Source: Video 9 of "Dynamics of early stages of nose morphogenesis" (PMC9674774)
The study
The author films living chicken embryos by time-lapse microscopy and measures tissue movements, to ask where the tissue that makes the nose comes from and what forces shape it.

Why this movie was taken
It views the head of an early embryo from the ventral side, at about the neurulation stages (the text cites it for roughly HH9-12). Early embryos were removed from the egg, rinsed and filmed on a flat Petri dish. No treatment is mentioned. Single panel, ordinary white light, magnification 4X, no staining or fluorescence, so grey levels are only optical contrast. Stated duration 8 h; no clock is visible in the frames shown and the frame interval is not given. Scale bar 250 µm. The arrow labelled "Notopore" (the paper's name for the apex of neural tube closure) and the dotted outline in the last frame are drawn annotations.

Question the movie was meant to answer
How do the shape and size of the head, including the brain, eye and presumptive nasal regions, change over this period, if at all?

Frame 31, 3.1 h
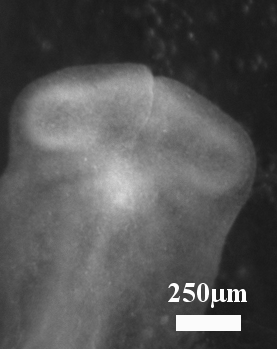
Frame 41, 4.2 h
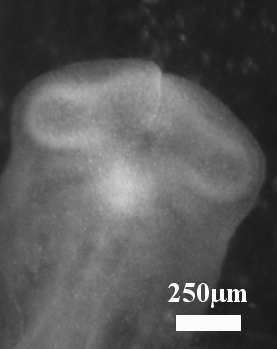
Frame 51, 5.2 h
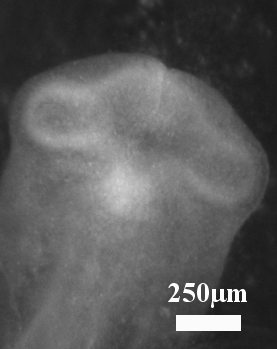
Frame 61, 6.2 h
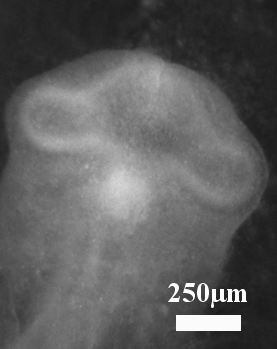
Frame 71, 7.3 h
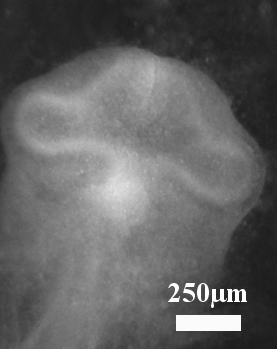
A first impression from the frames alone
A pocket opens rostral to the optic vesicle, away from the outlined 'nasal hairpin'. Frames: the neuroepithelial rim dips inward at the vesicle base while the outer contour stays convex, leaving a darker wedge. It is clear on the projecting side from about 3 to 4 h and on both sides by about 7 h. Established: olfactory precursors lie in head ectoderm beside the anterior neural folds, outside the neural tube. Inference: the ectoderm over the wedge is a plausible olfactory territory, and separation from the neural wall might free it to thicken or let mesenchyme enter. The dotted outline instead lies along the caudal wall of a vesicle. The two places make competing predictions about where nasal tissue starts.

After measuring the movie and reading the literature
A gap widens beside the growing eye stalk
In one filmed chick head, as the forebrain swells, the outer head outline moves forward while the brain wall at the root of each eye stalk lags, so a wedge-shaped interval widens on both sides; two other embryos also show the wedge, but nothing in the films tests whether it has to do with the nose.

First, what could not be tested: no sections, stain, 3D view, fate label or manipulation is available. A true space between layers, its cause, and any link to the nose therefore remain inference.

What is seen: in this ventral view the chick forebrain turns from a smooth bar into a central swelling with two optic vesicles. At the rostral angle between each vesicle and the midline forebrain, the bright neural wall and outer head outline draw apart, leaving a dimmer wedge. In this one embryo the interval grows from 97 to 149 µm on the left and 91 to 146 µm on the right. The neural rim goes from nearly straight to 50-60 µm concave, while the outline stays convex except for a 1-5 µm dent late on the right. Both sides leave baseline at about 2.5 and 3.1 h, earlier than the reader's 'both sides by 7 h'. The change is not confined to the bends: the left midline flank gains about 14 µm and the right vesicle tip about 19 µm.

At the left base the outline advances and the rim falls back. Against the bright midline spot the shares are 84 and 31 µm; without that reference, about 65 and 50 µm. So both forward growth and inward lag contribute. Width has stopped growing by mid-movie, so enlargement alone does not make the wedge.

The wedge is present in 2 of 2 other ventral embryos opened (Videos 10 and 13); its widening was not measured there. Evidence for two separate layers is thin: a clear trough on one of two sides in Video 10, possibly helped by background glare, shallow dips in Video 13, and none in Video 9.

The paper partly covers this. Fig. 5C, from this movie, has an arrow at the left bend, labelled as constriction of the stalk base. HH11 stills and Fig. 8 show the wedge without comment. The paper puts nasal territory below the eye capsule and the last frame outlines the caudal vesicle wall, so the two positions do differ.

The nasal inference cannot be judged. Olfactory precursors are known to lie in bilateral head ectoderm at HH10-11, compatible with skin near the wedge but not specific to it, and no pit forms in the film. Optic vesicle elongation is known to continue without the tip and adjacent ectoderm, so an outer layer bridging a concave neural angle is the ordinary expectation. The finding is a real shape change of a known kind; only its measured timing and width, in one embryo, add to the paper.

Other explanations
1. Projection: tilt or rotation of the head exposes an oblique neural wall (about 12% as main cause). For: single view, asymmetric head, plateau without trough. Against: both sides open together; present in two other ventral embryos. Not excluded without 3D.
2. Swelling or deteriorating skin lifts off (about 5%). For: debris and fuzzy outline late in Video 9, embryo out of the egg; right vesicle tip interval also grows by about 19 µm. Against: left tip interval shrinks; HH11 stills in the paper show the same shape.
3. Focus loss or glare (about 3%). For: background rises late. Against: stable sharpness, rim tracked.
A separate question, whether this has a nasal role: for, olfactory precursors are bilateral head ectoderm at HH10-11. Against, no marker, fate, thickening or pit here, and the wedge is a silhouette while the outline lies on the ventral face. Untested. Mesenchyme or crest entering the wedge: no moving cells resolvable; untested.

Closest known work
Nearest: PMC9674774 (opened, source). Same movie; reports stalk-base constriction and brain dilation, shows the wedge unremarked. Left as new: only the measured widening and onset of the interval (1 embryo).
PMC9278851 (opened, keyword passages): chick optic vesicle elongation persists after removal of the distal tip and adjacent surface ectoderm, and ventral forebrain alone elongates. Same process; the wedge is not mentioned in those passages.
PMC4330794 (opened, keyword passages): at HH10-11 median ectoderm is adenohypophyseal and Raldh3-positive olfactory placode ectoderm lies on both sides. Supports extraneural olfactory origin; does not map onto the wedge or the outline here.
PMC3628928, PMC3748341, PMC5155537 (not opened, search abstracts): optic vesicle fate map; lens/olfactory progenitor signals; lens and otic placode assembly.
Searches on neural crest, ectoderm and optic vesicle mechanics returned no paper about this gap, but they cover titles and abstracts of open papers only; classical chick atlases and sections were not reachable.

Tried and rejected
Uniform growth: rejected, width plateaus while the wedge deepens. Splice or repeats within frames 1-76: none. Empty hole: not supported in Video 9. Rim dipping alone: rejected, since the outline also advances under either reference; but forward movement alone is also insufficient, and the split depends on the reference. Video 13 fixed lines are not drift-corrected and start inside a changed head in late frames, so no growth rate is taken. Late traces jump between ridges on the right and have missing values on the left; medians used.

